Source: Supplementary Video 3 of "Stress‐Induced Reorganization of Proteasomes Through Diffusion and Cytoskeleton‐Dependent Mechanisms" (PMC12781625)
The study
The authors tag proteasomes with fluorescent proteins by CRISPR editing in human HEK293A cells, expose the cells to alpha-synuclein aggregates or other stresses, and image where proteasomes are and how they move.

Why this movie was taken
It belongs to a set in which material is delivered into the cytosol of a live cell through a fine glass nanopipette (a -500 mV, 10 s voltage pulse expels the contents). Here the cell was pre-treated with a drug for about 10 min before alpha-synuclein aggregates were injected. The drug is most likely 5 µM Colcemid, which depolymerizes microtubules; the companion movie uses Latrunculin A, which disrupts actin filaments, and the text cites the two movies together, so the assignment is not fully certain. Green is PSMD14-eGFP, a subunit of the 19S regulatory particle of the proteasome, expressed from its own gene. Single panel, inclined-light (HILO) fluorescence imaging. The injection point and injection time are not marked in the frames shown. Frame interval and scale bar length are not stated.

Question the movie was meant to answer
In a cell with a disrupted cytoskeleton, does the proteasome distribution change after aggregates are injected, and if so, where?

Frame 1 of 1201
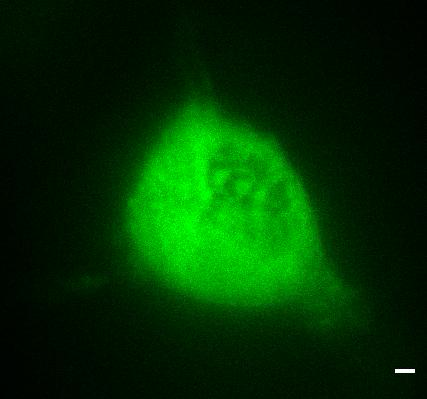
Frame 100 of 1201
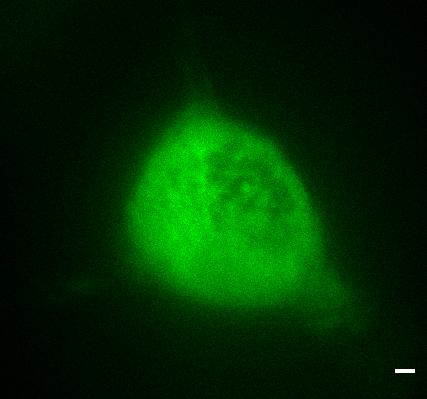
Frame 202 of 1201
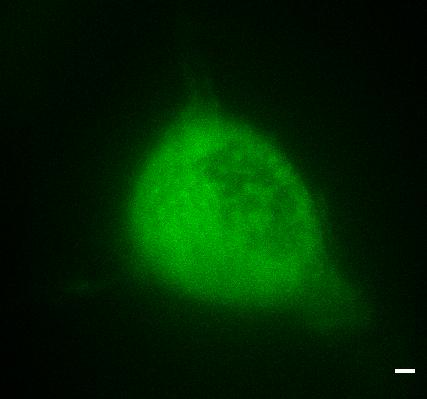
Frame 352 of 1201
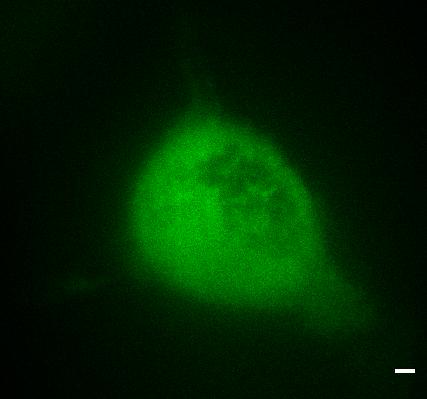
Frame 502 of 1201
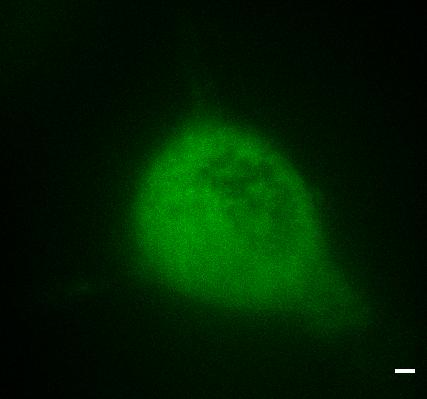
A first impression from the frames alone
A round proteasome-poor void opens and heals; its lifetime can tell injected fluid from a membrane-bounded space. The denser viewing behind Note 1 recorded an abrupt interior shift at frame 10, then a smooth round void nearly two scale bars wide at frames 22-25, with PSMD14 at its centre about 58% of the brighter side, closed by about 43. The sheets here skip the void but show leftover pits at the border at frame 35. Proteasomes are known to diffuse through cytosol, so a pocket of unmixed buffer should blur from its edges, and quickly. A smooth boundary that shrinks inward over many frames would instead suggest a membrane-bounded space, a dent around the pipette, or a gel-like cytoplasm that excludes proteasomes for a while. My inference is that this is the injection or pipette entry; which of these made the void is open.

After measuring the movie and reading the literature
A brief round hole in one injected cell
In one drug-treated cell, a smooth round space poor in labelled proteasomes opened suddenly near the presumed time of injection and closed within about ten frames. Whether it was a bounded pocket of fluid, a dent or mixing buffer was not tested.

What is untested comes first. There is no pulse log, membrane marker, pipette dye or stated frame interval, so neither the cause nor the nature of this event can be proved. The one available site test went against injection at the void: Fig. 2C shows this cell mirrored, with its injection circle about 3.4 bars away (by eye), and that site shows no dip.

What is seen is clear. In one event in one cell, a smooth round proteasome-poor space is absent at frame 22, complete at 25 and reduced to pits by 34. It is about 1.8 scale bars wide, with its centre at 57% of the bright cytoplasm. It is the largest frame-to-frame change in the movie, and drift or saturation does not explain it.

Does it close like a bounded pocket? The evidence is mixed. Its area falls by 58% between frames 25 and 31 while its edge does not broaden (12.6 to 9.4 px). Pure blurring to that area should give an edge over 20 px. However, the edge is already soft at the start, a blurred sphere fits frame 28, and the fixed-centre depth at 31 (0.73) agrees with blurring (0.69-0.72). Only the noise-biased darkest pixel (0.62) disagrees. I put a bounded pocket at about 0.5.

Is the pipette the cause? Timing favours it. The routine is penetrate, pulse for 10 s, retract. The interior jumps at frame 10, a pit appears beside the future void, and the void opens within 15 frames. In the Latrunculin movie a dark spot appears and disappears abruptly, frames 79-109, with cell jumps at both ends, about at the marked site. But the main movie lacks an exit jump, its dwell is 21-33 frames depending on the measure, and the dark-spot score reaches 0.143 in an uninjected movie, close to 0.156 here. I put pipette handling at about 0.7.

The void does not repeat: 0 of 5 other movies, including 0 of 3 injected. It cannot be tied to Colcemid or generalised to nanopipette injection.

Neither the source text read, nor Fig. 2, nor the supplement passages report it. The nearest opened paper, PMC13008352, shows injected fluid expanding the cytoplasm's solid phase; what remains new is one visible, reversible space. If aggregates were trapped in it, this cell would be a weaker negative for foci, which is a question and not a finding. Buffer-only injections with dye and a membrane marker would decide.

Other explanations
1. Freely mixing injected buffer, perhaps resupplied by the pulse. For: PBS is injected; the sphere model fits frame 28 and the fixed-centre depth fits frame 31. Against: edge not broader at 31. About 0.2.
2. Dent by the pipette or dorsal membrane. For: loss without an in-plane rim; the LatA spot may be one. Against: far wider than the stated 0.6-0.8 um tip if the bar is about 2 um; starts after the frame-10 jump and shrinks smoothly. About 0.25; overlaps a membrane-lined pocket.
3. Vacuole or membrane dilation not caused by injection. For: circle elsewhere; no similar void in 3 other injected movies. Against: it follows the only whole-interior jump within 15 frames, 1 event in 401 sampled frames; none in 2 uninjected movies, which are patch-clamp and not matched controls. About 0.25.
4. Imaging artefact. Against: coherent shrinking object in 3 sampled frames, brightness elsewhere steady. Below 0.02. Frame 10 itself may be a cut or focus step.

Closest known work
Nearest opened: PMC13008352 (passages). Same: fluid injected through a micropipette expands the solid phase of cytoplasm. Differs: pressure through a whole-cell patch, surface beads as readout, no discrete void in the passages read.
PMC11116494 (passages): voltage-driven nanopipette injection, about 33 fl/s estimated for 24 nm tips, no residual membrane damage by SICM. Differs: finer tip, no cytosolic marker during the pulse in the passages read.
PMC5264641 (one keyword read): survival after nanoinjection; no void passage returned.
Not opened, abstract only: PMC12531870, PMC7895973.
Left as new: one visible, round, reversible proteasome-poor space in one cell during a nanopipette experiment. Vacuole-like dilations in neurons are a memory lead, not confirmed by search.

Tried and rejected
- Saturation, drift, black frames as cause: rejected.
- Bright rim from in-plane displacement: absent at frame 25. Optical flow was too noisy to use.
- Dip at the Fig. 2C circle: none, 1.02-1.12. Against my reading.
- Search for 33-frame dark spots: main 0.156 (top hit is the void itself), LatA 0.156; but uninjected patch-clamp movies reach 0.143 and 0.131, so the score is not specific. Only the LatA trace is a clean step. Videos 1 (0.075) and 2 (0.058) show nothing convincing.
- Diffusion in real units: not usable, as frame interval and pixel size are unstated. If 1201 frames span 15 min (0.75 s each) and pixels are 107 nm, open buffer would refill in about 0.3-2 s against about 4.5 s seen; this is conditional.

